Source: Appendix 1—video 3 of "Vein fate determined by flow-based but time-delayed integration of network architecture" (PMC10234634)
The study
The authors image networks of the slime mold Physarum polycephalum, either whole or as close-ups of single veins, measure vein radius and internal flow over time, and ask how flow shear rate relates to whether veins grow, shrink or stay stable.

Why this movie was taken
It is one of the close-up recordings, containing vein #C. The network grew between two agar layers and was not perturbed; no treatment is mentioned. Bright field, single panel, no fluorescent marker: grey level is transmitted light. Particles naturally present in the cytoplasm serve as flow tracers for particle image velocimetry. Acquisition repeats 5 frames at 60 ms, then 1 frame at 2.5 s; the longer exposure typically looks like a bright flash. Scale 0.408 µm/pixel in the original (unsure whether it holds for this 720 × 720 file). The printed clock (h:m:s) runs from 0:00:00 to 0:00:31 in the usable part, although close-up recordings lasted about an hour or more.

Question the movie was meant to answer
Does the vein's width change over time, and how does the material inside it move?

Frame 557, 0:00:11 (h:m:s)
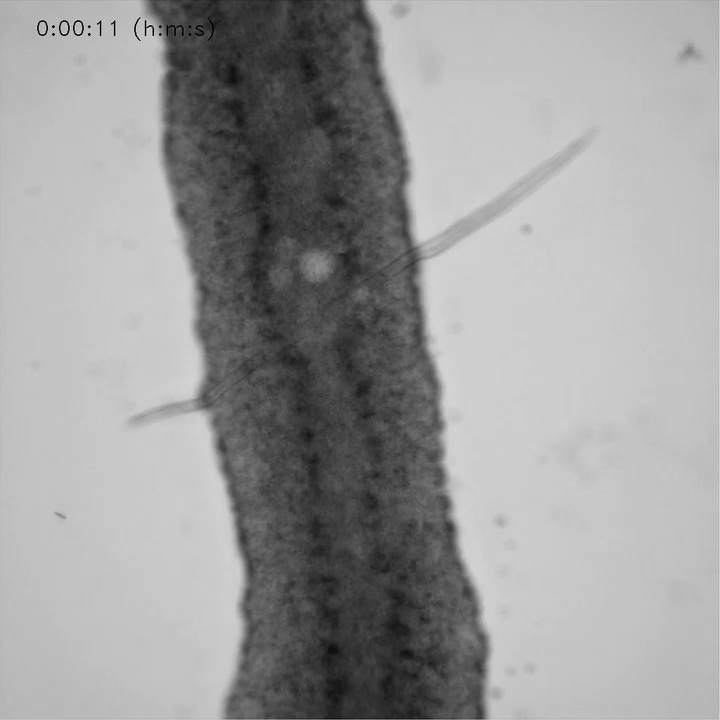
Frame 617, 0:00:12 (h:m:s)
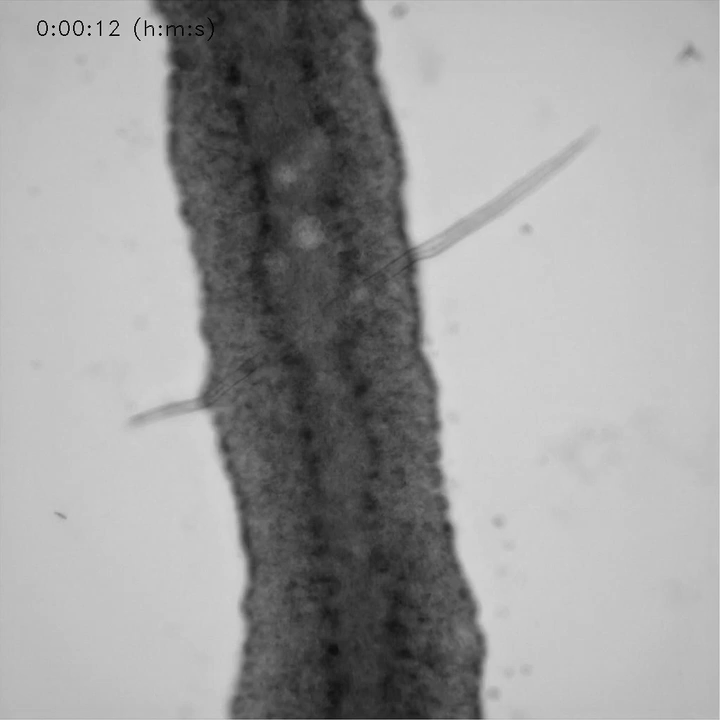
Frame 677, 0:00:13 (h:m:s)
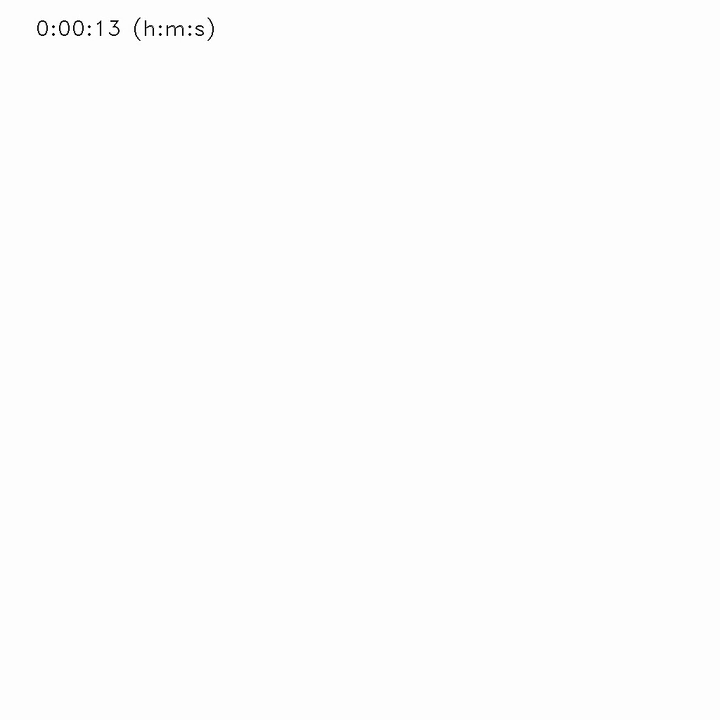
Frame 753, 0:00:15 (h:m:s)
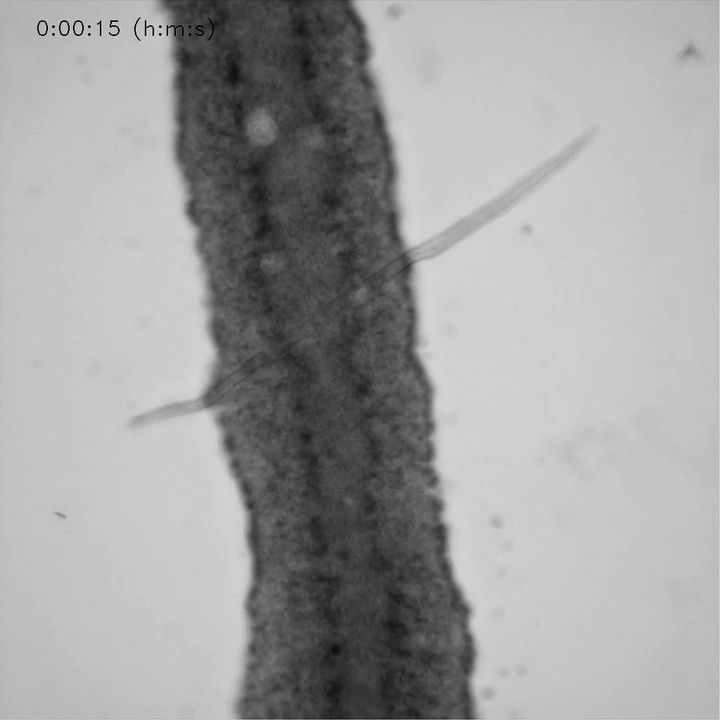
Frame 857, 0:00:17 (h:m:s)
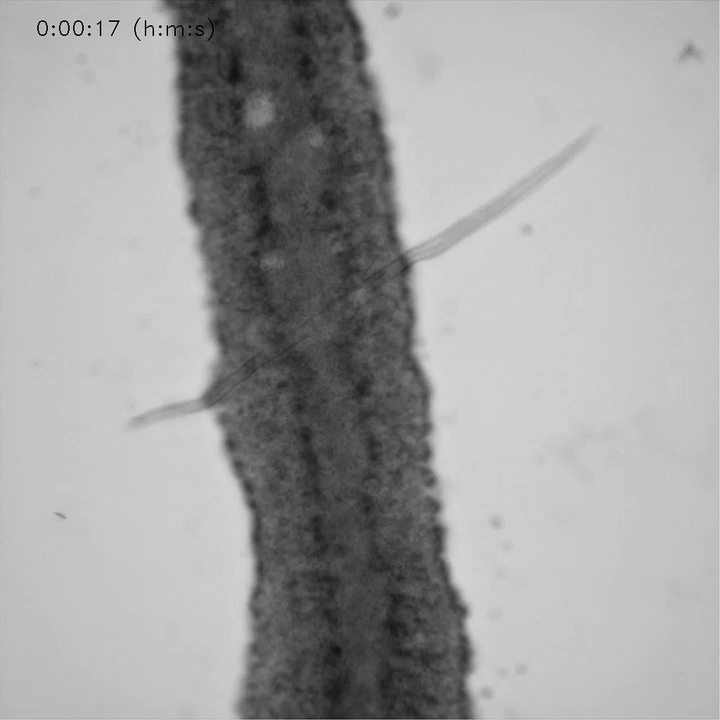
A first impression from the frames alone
A vacuole leaves the stream at flow reversal, is held at the channel margin, and is lost when the fast stream arrives. One of two small pale bodies that arrive with the large vacuole near 0:00:11 seems traceable across the sheets. When flow reverses it slips back only about 5 µm and stops beside the dark band, while its companion is carried off. It stays there from about 0:00:12 to 0:00:21, creeping slightly in the flow direction of the moment, then shifts toward the fibre and is gone by about 0:00:23, during the fast stream. This links notes that treated these as separate events. Cytoplasm at the margin may gel around suspended bodies during the stall at each reversal and soften or tear again under high shear. That would make the effective channel wall change within a single contraction cycle. Capture by simple settling into slow fluid and release by drag alone are rival readings.

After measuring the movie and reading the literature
Vacuole parks beside stream, then disappears
In one slime-mould vein, one small bubble-like body stopped at the edge of the inner channel as a weak flow turned, stayed there for about a minute and a half even with a stream passing it, then shifted downstream and vanished, most simply because it had lodged on a wall layer that was already stationary.

Tests that decide the mechanism are missing: depth, local stiffness and many tracked bodies. What follows is one complete event in one vein.

Physarum endoplasm shuttles inside a more stationary wall layer. Here a small pale body arrives with a large vacuole, slips back about 20 um when the weak stream turns, and stops at the left channel margin while its companion goes upstream. It remains within a few pixels from frame 633 to 1057. The printed clock runs about 9.3 times slow, since each 15-frame repeat spans about 2.8 s; the corrected contraction period is about 114 s and the hold about 85 s.

The hold is more than a general stall. At frames 1081-1089 a free body 35 pixels away moves 20 pixels in 0.18 s while this one moves less than a pixel. Texture correlation shows a static lane out to x 273 and mobile material beyond about x 281; the body sits in the static lane. It is then displaced downstream and is missing at 1129, when a body of similar contrast appears 313 pixels downstream at stream speed. That these are the same body is inferred.

The lane stays static immediately after release, so local tearing of the margin is not seen. Before and during capture, flow is too weak to tell static from merely slow material, so new gelation there is neither shown nor excluded.

Other bodies limit any rule. The large vacuole lodged in mid-phase, not at a reversal, and left upward. A right-margin body slid 35 pixels with the fast stream and stopped; a body there then lasted over nine minutes, though it faded during the slide and identity is likely only. The companion passed along the left margin without stopping, and one pairing suggests fast flow near the large vacuole's former resting place. Much later the static zone is narrower, so the effective wall does change over minutes; whether it does so within one cycle is untested.

Passive lodging and drag release is my preferred account at about 60%; slow liquid near a wall and cyclic gelation remain possible. Four other movies gave no usable test.

The source passages, both plots of vein #C, app2-fig3 and the checklist report averaged shear and radius, not this event. The nearest paper opened describes streaming through stationary ectoplasm and membrane-free channels. What is left as new is a single traced case, not a mechanism.

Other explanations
1. Body in slow but liquid fluid near the top, bottom or side wall, about 20%. For: weak flow, slow creep, no depth information; bodies at mid-channel also hover near zero speed during a stall (frames 1441-1561, checks kymograph lane in 17, and 41). Against: <1 px beside a 113 px/s stream 35 px away, in a lane static to x 273.
2. Margin gels during the stall and softens or tears under shear within one cycle (the reader's reading), about 15%. For: hold under shear, sudden loss, and the right-margin body is moved by the same stream; the static zone is narrower at 3700-3900. Against: the lane stays static straight after release; large vacuole lodged away from a reversal; a right-margin body stays >9 min through later faster flow.
3. Identity error or loss by defocus, about 5%. The hold track is near continuous, but the 2.5 s gaps leave the downstream match at 1129 unproven.

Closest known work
Nearest opened: PMC6478327 (passages). Same: endoplasm flowing through more stationary ectoplasm, channels without bounding membranes made by pressure-driven flow, gel-sol transitions acknowledged. Differs: mesoplasmodia and a lumped model; the passages read have no single-body capture. Left as new: one traced body that stops, is held beside the stream and goes.
PMC4057197 (passages opened): two-phase sol/gel model of droplets; cites sol-gel models of flow-channel formation.
PMC10234634 (source, passages opened): no such event in what was read.
PMC3734023 (abstract opening only, a check, not opened): sol-gel state of amoeba actomyosin regulated by shear; nearest to the proposed mechanism, so the mechanism is not new.
PMC2112616 (endoplasm rheology, 1983): seen in a reference list only.

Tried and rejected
PIV without background removal locked to static texture. With background removal, group peaks below r 0.5 are unreliable; the late +/-200 px/s estimate (r 0.26-0.35) is indicative only. First left track hit its search radius at 1113, redone. First right track followed the wrong object, redone. The agar patch is noise in PIV and shows 1-3 px apparent shift in matching, comparable to the wall motion, so wall sharing of the creep is weak evidence. Blob pairing across the channel includes false pairs (for example a -300 px/s jump at 377), so it is used only for named bodies. Vein #B and video5 linkers unusable. Rejected: capture only at reversal (large vacuole) and margin position alone as cause (companion).

